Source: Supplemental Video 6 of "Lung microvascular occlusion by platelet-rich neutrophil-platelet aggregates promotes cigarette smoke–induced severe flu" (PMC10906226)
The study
The authors expose male C57BL/6J mice to cigarette smoke or room air for 4 weeks, give influenza A virus (PR/8/34 H1N1) or vehicle through the nose, and image the lung of live, anaesthetised, ventilated mice by multiphoton intravital microscopy.

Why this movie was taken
It is one of a set comparing three groups (room air + vehicle, room air + flu, smoke + flu) at days 2 and 4 after inoculation. By the text, this one is smoke + flu at day 4; the frames carry no group label. Single panel, 2D time series. Pseudocolours: purple, FITC-dextran injected into the blood (marks perfused microcirculation); red, neutrophils (anti-Ly6G); green, platelets (anti-CD49b). Erythrocytes are unlabelled and appear as dark cells within the dye. The printed clock runs from 0.00 to 2.20 s. The matching figure gives a 50 µm scale bar; it is unsure that this applies to the bar in the movie, which has no printed length.

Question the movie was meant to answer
Where are neutrophils and platelets in the lung microcirculation, how do they relate to each other, and is there movement or blood flow over these seconds?

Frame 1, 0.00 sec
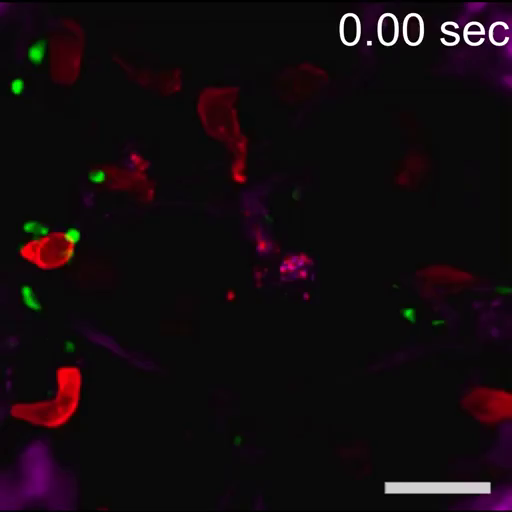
The lung's alveolar capillaries form a dense mesh around the airspaces, with segments often narrower than a neutrophil. Neutrophils must deform to pass, and even healthy lungs hold a marginated pool of them, while platelets and erythrocytes normally slip through within seconds. Influenza inflames this barrier, and smoke exposure may add to the injury. The movie asks whether neutrophils and platelets lodge here together and whether blood still moves past them.

In this first frame neutrophils are numerous, and several are elongated, bent or drawn into a tail, as expected of cells squeezed into narrow vessels or crawling. One brightly labelled neutrophil has platelets against its surface, another has a single platelet at its end, and other platelets lie apart. These contacts suggest neutrophil–platelet aggregates, though overlap in one optical plane does not prove adhesion.

Dextran fills only a few patches at the margins and faint strands elsewhere. The dark centre may be airspace, poorly perfused capillaries or tissue outside the focal plane, so blocked flow cannot yet be inferred. A central cluster of Ly6G-positive specks mixed with dextran is probably neutrophil debris or material inside a phagocyte. Only the coming frames can show which cells are stationary and whether blood is flowing.

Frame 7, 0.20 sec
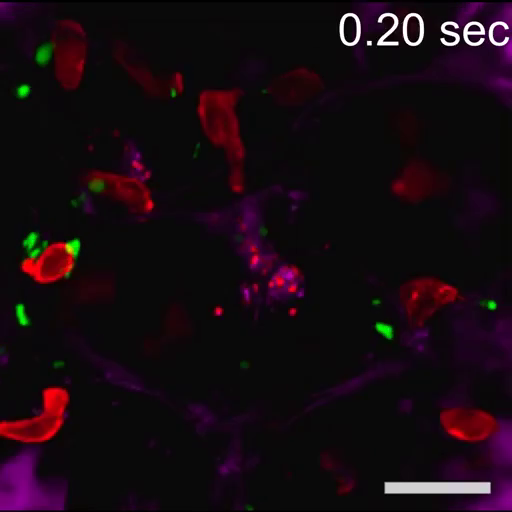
The ventilated lung is moving as a tissue, carrying its blood cells with it. Neutrophils, nearby platelets and the central Ly6G-positive debris shift together, and the shift grows smoothly from slight near the top to larger, down and leftward, in the lower and right parts. That gradient fits alveolar walls stretching or sliding with ventilation, rather than neutrophils crawling, which takes minutes to cover such distances.

Against that shared motion, the bright neutrophil keeps platelets on its surface and the bent neutrophil keeps its shape. This supports retention, though 0.2 s is too short to prove firm adhesion. A few small platelets newly visible, including one at an elongated neutrophil's tip, may have arrived in the blood or risen into focus.

Dextran now traces thin, curved walls around the dark spaces, so much of that darkness is probably alveolar airspace rather than blocked capillaries. Because the optical plane has also shifted, the added dextran does not show renewed perfusion, and no erythrocyte passage can be followed yet.

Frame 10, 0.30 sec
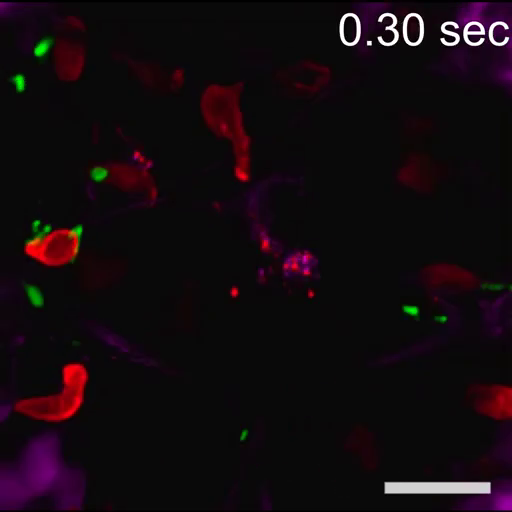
The ventilated lung now swings back: neutrophils, nearby platelets and the central debris move together, upward and mostly rightward, farthest in the lower and right regions. This reverses the earlier shift and supports cyclic ventilation, perhaps with a heartbeat component. The change comes in one step after an unchanged view, probably reflecting a slower acquisition rate, so tissue speed cannot be read.

Through this reversal, the brightest neutrophil keeps its platelets, the bent neutrophil keeps its shape, and the platelet over another neutrophil stays with it. Several platelets lying apart also move only with their surroundings, so these cells are probably lodged or adherent rather than flowing.

The small platelet at the elongated neutrophil's tip vanishes as that neutrophil dims, making a focus change likelier than blood-borne arrival. Dextran-outlined walls fade likewise, which is not evidence of lost perfusion. A stretched platelet signal beside a right-hand neutrophil could be flow or deformation; flow remains unproven.

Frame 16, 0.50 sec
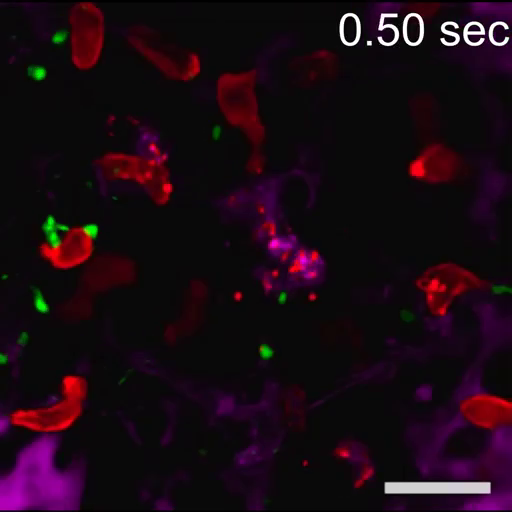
The ventilated lung is now deforming and carrying a different depth of alveolar wall into the optical plane. Upper neutrophils move up while lower ones move down, so the tissue is stretching as well as sliding. The change comes in two steps, and many neutrophils sharpen together as dextran-filled capillaries emerge below the centre. Part of that darkness I assigned to airspace was therefore perfused tissue out of focus.

The brightest neutrophil keeps platelets on the same side while the clump's outline changes. Seeing them together through several depths strengthens the case for a true aggregate. The single platelet over another neutrophil shrinks and fades as that cell sharpens, probably because it lies at a different depth rather than because it detached. The stretched platelet stays beside the right-hand neutrophil's tip, which weakens the flow explanation.

Ly6G-bright specks now appear in several neutrophils, perhaps clustered or internalised antibody. New platelets near the central debris cannot be called arrivals, and blood flow remains untested.

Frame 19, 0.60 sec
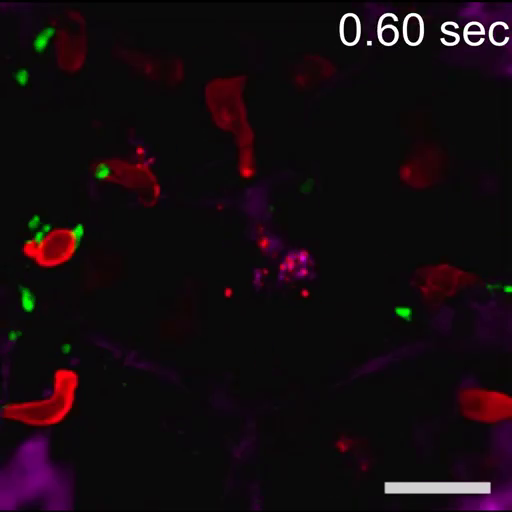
The alveolar walls recoil from the stretch of the previous interval. Upper neutrophils move slightly down and lower ones up, while most cells are carried leftward, as cyclic ventilation would do. This again comes as one step after an unchanged view. Deeper or shallower tissue leaves focus with it: capillary dextran below the centre and several neutrophils fade together, so this is not perfusion loss.

The platelet over the upper-left neutrophil brightens again near its end as that cell dims. Its return supports the depth explanation and argues against detachment. The brightest neutrophil now shows a sharp Ly6G rim, expected of a surface label cut through mid-cell, and its platelet clump resolves into several separate bodies, probably individual platelets or small groups.

The platelet above the bent neutrophil, lost at 0.50 sec, returns to the spot in the tissue where one sat from 0.00 to 0.40 sec, so it is probably lodged there. Two platelets near the central debris disappear, and the focal change could explain both. Platelets along the left side move with the tissue, which favours retention. No erythrocyte passage can be followed, so flow remains unresolved.

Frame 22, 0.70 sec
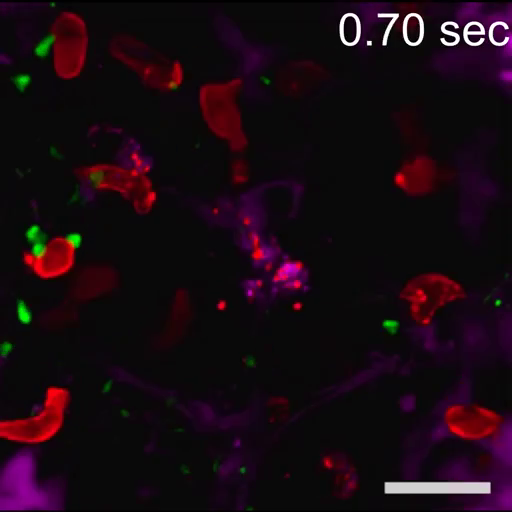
The ventilated lung is sliding again: its cells move down and mostly leftward, slightly near the top and farther in the lower and right regions. This repeats the first shift about half a second later, supporting cyclic motion. Capillary dextran, the right-hand neutrophil and faint neutrophils beside the brightest one emerge together, so another depth has come into focus.

The platelet over the upper-left neutrophil dims as that cell sharpens, again as depth would predict. The brightest neutrophil keeps platelets at two places on its surface, strengthening the case for an aggregate.

Many small, single platelets now appear around the dextran-filled capillaries below the centre. They could be circulating or lodged at this depth; whether they return to the same spots can help distinguish these. Their appearance alone does not show flow.

A second cluster of Ly6G specks mixed with dextran is clearer beside the upper-left neutrophil. Like the central one, it could be a phagocyte that took up both labels, or debris in plasma.

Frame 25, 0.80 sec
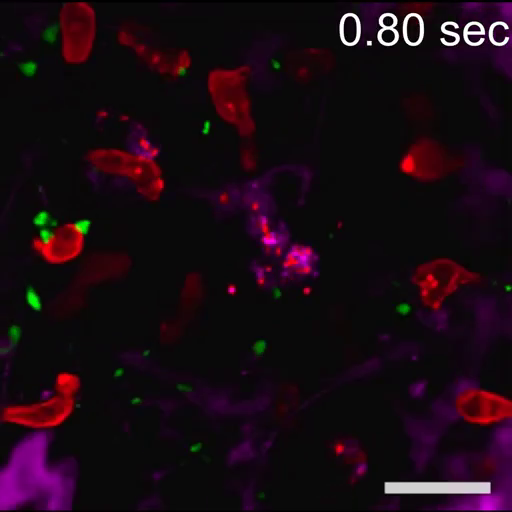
The ventilated lung swings back again: its cells move up and rightward in one step, almost together, reversing the previous slide. Following individual platelets through this swing now helps answer whether they are lodged. Three small platelets around the dextran-filled capillaries below the centre keep their spacing and travel with the nearby neutrophils, and the one just above them does likewise while brightening. They are probably retained in the capillaries, since freely flowing platelets should leave that pattern, though 0.1 s cannot exclude slow or paused blood.

A bright platelet near the upper neutrophil was already faintly present there, so it came into focus rather than arriving. The platelet over the upper-left neutrophil disappears along with faint neighbours, again probably by depth. The brightest neutrophil keeps platelets at both surface sites.

The two Ly6G–dextran clusters also move intact, favouring material held in or on cells, possibly phagocytes, over debris drifting in plasma. Blood flow remains unproven.

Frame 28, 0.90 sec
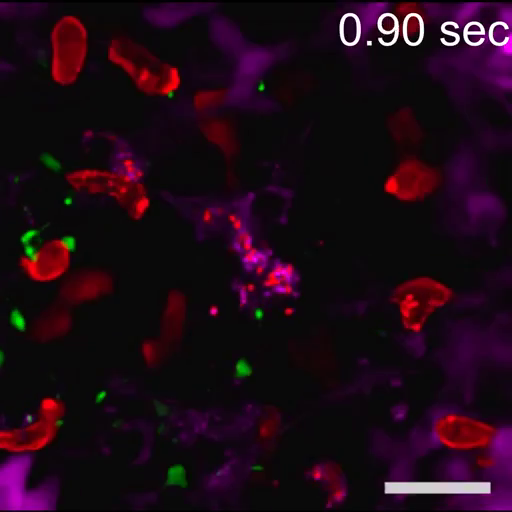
The ventilated lung makes its largest slide so far, carrying all its cells down and leftward in one step, somewhat farther in the lower and right regions. Since the last such slide was only 0.2 s ago, the half-second repeat I noted earlier is not a reliable rhythm; ventilation, probably mixed with heartbeat, is being sampled too sparsely. More dextran-filled wall is in focus than in any earlier view.

Platelets give further evidence of retention. The brightest neutrophil keeps platelets at both surface sites, and a small one stays at the tip of an elongated upper neutrophil. Several isolated platelets also keep their places among neighbours. Of the three around the lower capillaries, one remains clear while two dim, probably by depth.

A branching, dextran-filled capillary emerges beside the upper neutrophil as that cell fades, showing dye-filled vessel near it but not flow. Two platelets beside the upper-left neutrophil sharpen as its Ly6G signal resolves into specks. Both were faintly present in the same places at 0.70 sec, the rounder one also at 0.40 sec, so they came back into focus rather than arriving in blood. The topmost neutrophil's platelet pair fades from view at this depth. No erythrocyte passage can be followed.

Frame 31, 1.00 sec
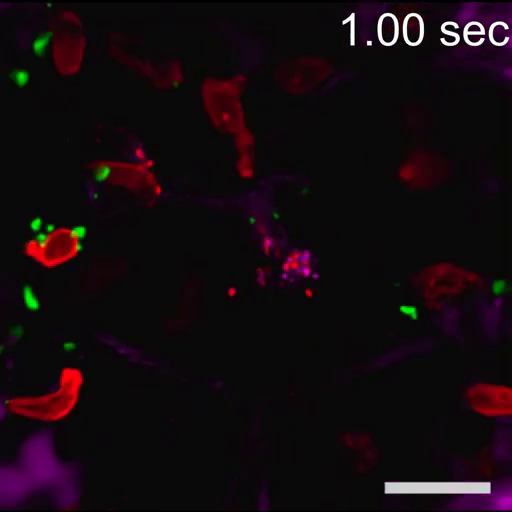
The ventilated lung swings back up and rightward in one step, farthest in the lower and right regions, and brings another depth of alveolar wall into view. The capillary bed below the centre and several neutrophils fade together, while thin, slanting dextran strands emerge. These strands are probably alveolar walls cut edge-on, with airspace between them. This refines my earlier reading: the same dark region can be airspace at one depth and perfused wall at another.

The brightest neutrophil again shows its Ly6G rim, and its platelets resolve into several small bodies at the same two sites. The platelet over the upper-left neutrophil also returns as that cell's outline softens. Such recurrence is hard to explain by passing platelets and supports retention.

The pair beside the topmost neutrophil and the bright platelet beside the right-hand neutrophil return as well. They had been visible in these places from 0.00 to 0.80 sec and were missing only at the depth seen at 0.90 sec, so they are lodged platelets refocused, not blood-borne arrivals. Two isolated Ly6G specks below the central cluster keep their spacing, so they too are probably held in place. Flow remains unproven.

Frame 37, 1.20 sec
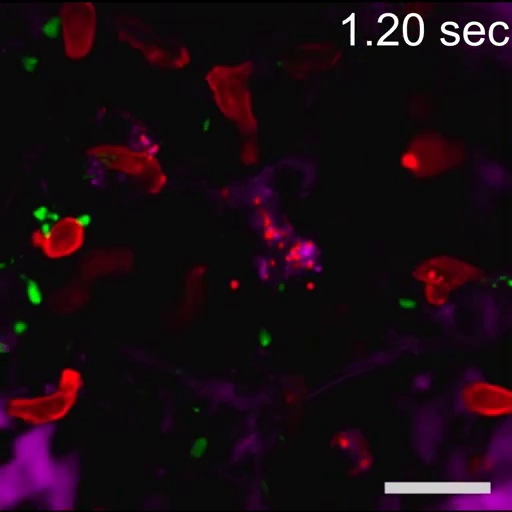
The ventilated lung first stretches, then shifts as a whole. In one step the upper neutrophils move slightly up and the lower ones down; in a second, nearly everything rises. Dextran-filled capillaries below the centre and faint neutrophils beside the platelet-bearing one re-emerge, and the right-hand neutrophil again shows Ly6G specks. This resembles the stretch at 0.50 sec, consistent with cyclic motion.

The two platelets beside the topmost neutrophil keep nearly the same spacing from it through both steps, so they are probably retained rather than passing through. The brightest neutrophil keeps platelets at both sites, while the platelet over the upper-left neutrophil fades as that cell sharpens, repeating the depth pattern.

One small platelet right of the bent neutrophil appears after the first step and is gone after the second. A platelet occupied that same spot in the tissue at 0.70 and 0.80 sec, so this is more likely a lodged platelet passing through focus than one in transit. Another tiny one near the lower capillaries, seen only after the second step, matches no earlier position and could be moving in blood, though depth could equally reveal it. Flow remains unproven.

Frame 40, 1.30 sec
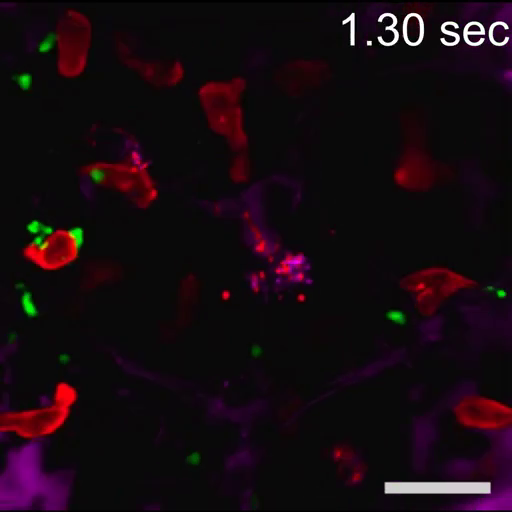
The ventilated lung drops back after its stretch and rise, carrying all its cells down and leftward in one step. The uppermost neutrophils fall about twice as far as the right-hand one, so the alveolar walls also shorten, recoiling from the stretch. Neutrophils beside the brightest one fade while thin, slanting dextran walls sharpen on both sides below the centre, so the optical plane again cuts alveolar walls edge-on.

This depth also brings back familiar platelets. The one over the upper-left neutrophil reappears at the same end of that cell. One also reappears above the bent neutrophil, at the tissue spot occupied at 0.00, 0.60 and 1.00 sec. If it is the same platelet, it has stayed lodged for about 1.3 s. The pair beside the topmost neutrophil and those at both sites on the brightest neutrophil also travel with their partners, adding to the case for retention.

The upper-right neutrophil's bright edge spot dims, and a faint upward extension shows beside it, as at 0.90 sec. This is probably another slice through an elongated or neighbouring cell rather than active reshaping within 0.1 s. Blood flow remains unproven.

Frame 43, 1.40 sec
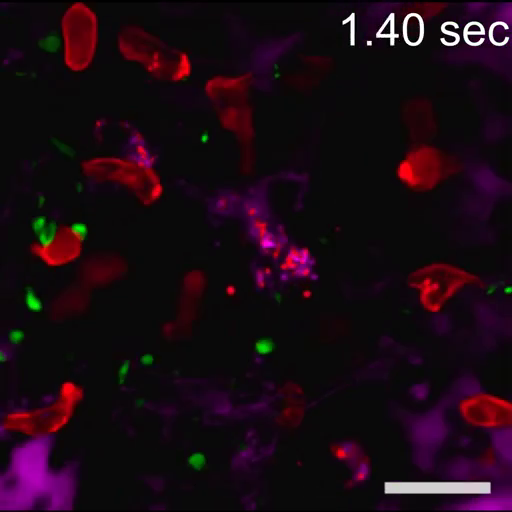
The ventilated lung moves up and rightward in one step, partly reversing the last slide. The upper neutrophils rise slightly more than the lower ones, so the alveolar walls are also stretching a little. This brings another depth into focus: dextran-filled capillaries emerge at lower right, along with faint neutrophils beside the brightest one.

Two isolated platelets below the centre brighten while nearly keeping their places, which favours retention. The brightest neutrophil loses its Ly6G rim but keeps platelets at both sites, while the platelet over the upper-left neutrophil again disappears as that cell sharpens. Beside the topmost neutrophil, one platelet of the pair dims and the other almost vanishes. The same pair was lost and regained around 0.90 sec, so depth is the likelier cause than departure.

The faint, stretched platelet signal above the upper-left neutrophil returns to the place it held at 0.70 and 0.90 sec. This favours a deformed, lodged platelet over one smeared by flow. The speckled cell at lower right again contains dextran, as at 0.80 and 0.90 sec; like the two earlier clusters, it may be a phagocyte. Blood flow remains unproven.

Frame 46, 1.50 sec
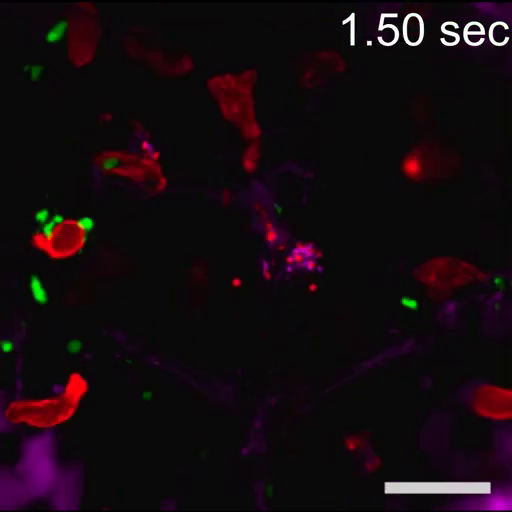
The ventilated lung keeps rising and moving rightward in one step, farther in its lower and right regions, and returns to much the same alveolar-wall depth seen at 1.30 sec. Slanting dextran walls come back below the centre while the capillary bed and faint neutrophils there fade.

That return tests retention. Both platelets beside the topmost neutrophil brighten again, so their dimming at 1.40 sec was probably depth rather than departure. The platelets over the upper-left neutrophil and above the bent one also reappear, and the brightest neutrophil regains its Ly6G rim with platelets still at both sites. A bright platelet near the right-hand neutrophil was already faintly present, so it is unlikely to be a new arrival.

The stretched platelet signal above the upper-left neutrophil is gone, as are several lower platelets. The focal change could explain their loss, but some may have left in the blood. The upper neutrophil's tail now looks pinched, perhaps squeezed within a capillary. Flow remains unproven.

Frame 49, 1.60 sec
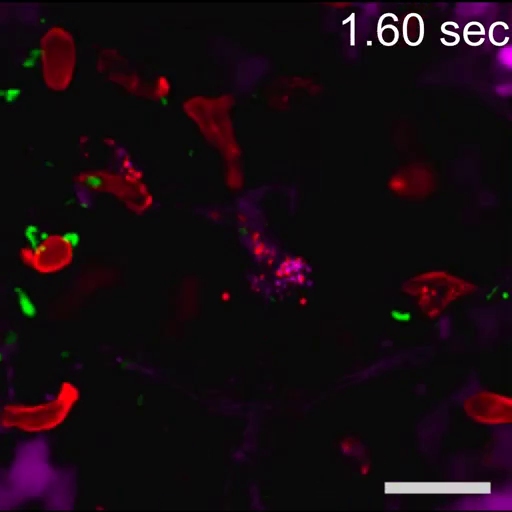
The alveolar walls now recoil: the ventilated lung drops down and leftward in one step, and the upper neutrophils travel farther than the bent and speckled cells below. The tissue is therefore shortening as well as sliding, undoing the recent rise. Bright dextran patches at the upper right are probably perfused tissue carried into view, not renewed flow.

Platelets pass another retention test. The pair beside the topmost neutrophil keeps its spacing through the largest displacement, and the platelet over the upper-left neutrophil stays with it. A small platelet is again at the elongated upper neutrophil's tip, as at 0.20 and 0.90 sec, which argues against my early suggestion of a passing arrival. On the brightest neutrophil, one platelet signal now overlaps the Ly6G rim, suggesting close contact without proving adhesion.

The upper neutrophil's tail looks continuous again, so its pinch may have been an optical slice rather than squeezing. A thin platelet streak beyond the right-hand neutrophil could be flow or deformation; flow remains unproven.

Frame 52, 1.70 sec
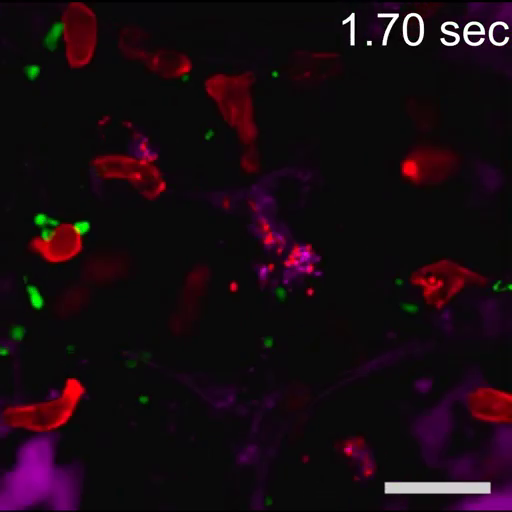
The ventilated lung stretches again, reversing the recoil just seen. In one step its upper neutrophils travel up and rightward several times farther than the bent and speckled cells below. The optical plane also changes depth: faint neutrophils beside the brightest one and capillary dextran below the centre re-emerge together.

The uneven stretch makes a useful retention test. The pair beside the topmost neutrophil, the platelet at the elongated neutrophil's tip and two isolated platelets beside the upper neutrophil all move with their local tissue. They are therefore probably lodged in capillaries. The brightest neutrophil keeps platelets at both sites, while the platelet over the upper-left neutrophil vanishes as that cell's rim sharpens, again fitting depth.

The streak beyond the right-hand neutrophil persists, now zigzagged, and moves with that cell. This favours a deformed or jostled lodged platelet over one flowing past. Two platelets below the central debris also return to spots in the tissue that were occupied at 0.50, 0.80, 0.90, 1.20 and 1.40 sec, so they are probably lodged and refocused rather than new arrivals. Flow remains unproven.

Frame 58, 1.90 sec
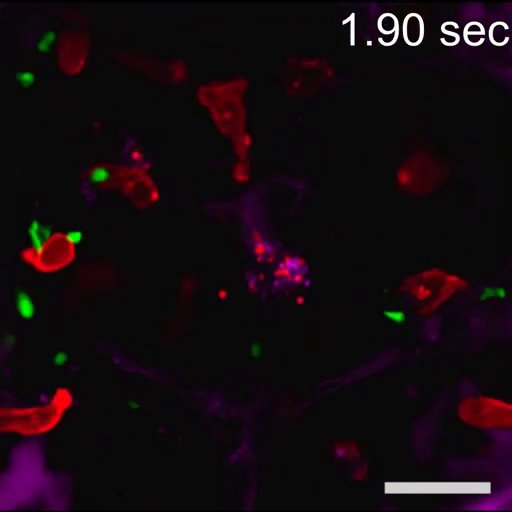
The ventilated lung first moves mainly in depth, then slides down and leftward. The first step brings up the capillary bed below the centre, faint neutrophils beside the brightest one and many small platelets, with little sideways motion; nearly as much dextran-filled wall is in focus as at 0.90 sec. The second reverses the focus, and alveolar walls cut edge-on return.

This round trip helps identify lodged platelets. The stretched platelet signal above the upper-left neutrophil reappears at the deeper or shallower plane, as at 0.70, 0.90 and 1.40 sec, so it is probably a deformed, retained platelet rather than flow. The platelet over that same neutrophil then returns as the cell dims. A platelet below the central debris brightens and fades at one tissue position, and several small ones around the lower capillaries reoccupy positions seen at 0.80 or 0.90 sec. The streak beyond the right-hand neutrophil vanishes and returns.

The brightest neutrophil keeps both platelet sites, though one clump now looks strand-like, from a different slice or platelets shifting within it. Specks and dextran again form an arc above the upper-left neutrophil, as at 0.50 and 0.90 sec, perhaps one phagocyte's outline. Flow remains unproven.

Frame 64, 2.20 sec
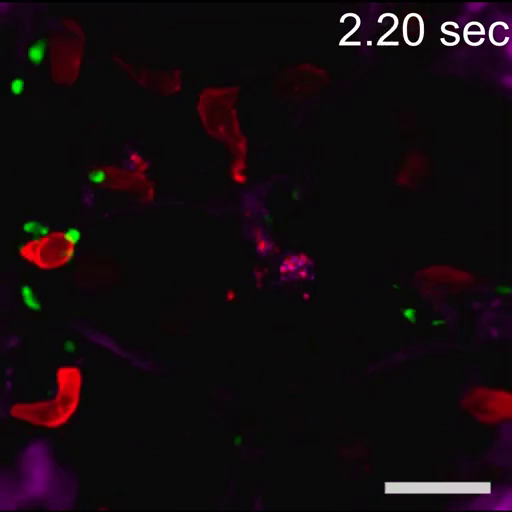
The alveolar walls recoil once more by 2.00 sec: upper neutrophils move slightly down while the lower ones rise and shift rightward, so the ventilated tissue shortens as it changes depth.

Known platelets stay with their partners through this step. The topmost pair keeps its place beside its neutrophil, the upper-left neutrophil's platelet stays bright, and the one at the elongated neutrophil's tip returns. The platelet above the bent neutrophil dims without leaving its spot. On the brightest neutrophil, the strand-like clump becomes rounded bodies again, so the strand was probably a slice or brief distortion.

The 2.20 sec view is not new biology. It is the 0.00 sec view again, with the same platelets and Ly6G specks, and the clock jumps from 2.07 to 2.20 sec as it comes up. The apparent change in the bent neutrophil's shape is therefore the recording starting over, not a cell remoulding itself.

Over the 2.0 s actually recorded, the followed neutrophils and most platelets therefore appear retained: about nine in ten platelet sightings fall at tissue positions occupied in at least three views. The rest are too brief to call moving. Without traceable erythrocytes, the movie cannot separate stopped from slow or unseen flow.

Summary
Alveolar capillaries are often narrower than neutrophils, which must deform to pass and can be held there by adhesion. Platelets can bind the retained neutrophils. The recording holds 21 views, ten per second, from 0.00 to 2.00 sec; from 2.20 sec it starts again. Throughout, the ventilated lung slides, stretches and recoils, carrying different depths of alveolar wall through focus. The largest field-wide slide is at 0.80–0.90 sec, and the most uneven ones, greatest in the upper part, come at 1.50–1.70 sec. Dextran-filled walls and capillaries therefore fade and return without proving changed perfusion. No single clean rhythm emerges, so ventilation and heartbeat cannot be separated.

Through this motion, the brightest neutrophil keeps platelets at two surface sites, resolved into several bodies at 0.60, 1.00 and 1.50 sec. The platelet over the upper-left neutrophil and the pair beside the topmost neutrophil recur with their partners. Once tissue motion is allowed for, about nine in ten platelet sightings fall at 29 positions occupied in three or more views. The bent and tailed neutrophils keep their general shapes.

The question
The movie answers this partly. Neutrophils lie scattered through the microcirculation, with platelets both alone and against some neutrophils; several visible neutrophils have none. The clearest probable aggregate is the brightest neutrophil with its platelets. Most followed cells move only with the tissue, which suggests retention for about two seconds, but not necessarily firm adhesion. In other work, influenza caused platelet aggregation in lung vessels of mice, with neutrophils located at the aggregates (PMC8632260).

Blood flow is not answered. Dextran shows that dye reached vessels, but no erythrocyte can be traced and focus keeps changing. Dye is sparse here, in about 2–7% of the field, whereas in three companion movies it fills a continuous capillary mesh. That difference could reflect poorer perfusion, but depth, field or display could also cause it. Stopped, slow and unseen flow remain possible. With no confirmed, matched comparison, the movie cannot attribute retention to smoke, influenza or their combination.

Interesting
1. Clusters of Ly6G specks mixed with dextran persist near the centre and beside the upper-left neutrophil (0.00–2.00 sec). They may be phagocytes that took up neutrophil debris and plasma dye; free antibody aggregates are possible. Confidence is low to moderate. Macrophage and lysosome markers, with an isotype control, would test this.

2. Ly6G signal differs widely between neutrophils. Dim cells might have left vessels, where injected antibody reaches less well, or be newly made; new circulating neutrophils carried less surface Ly6G in antibody-treated mice (PMC7265525). Depth explains at least some dimness, since the cells beside the brightest neutrophil brighten and fade together with focus. Confidence is low. Z-stacks with an endothelial marker and a genetic neutrophil reporter would separate these.

3. Platelets stay at the same two sites on the brightest neutrophil. These could be adhesive patches, or platelets wedged between cell and vessel wall. Persistence is fairly certain, the mechanism unknown. Gated 3D imaging with P-selectin or PSGL-1 blockade would test adhesion. CD41 would confirm platelet identity, since CD49b also marks NK cells, although those are larger and dimmer than platelets (PMC3176312).

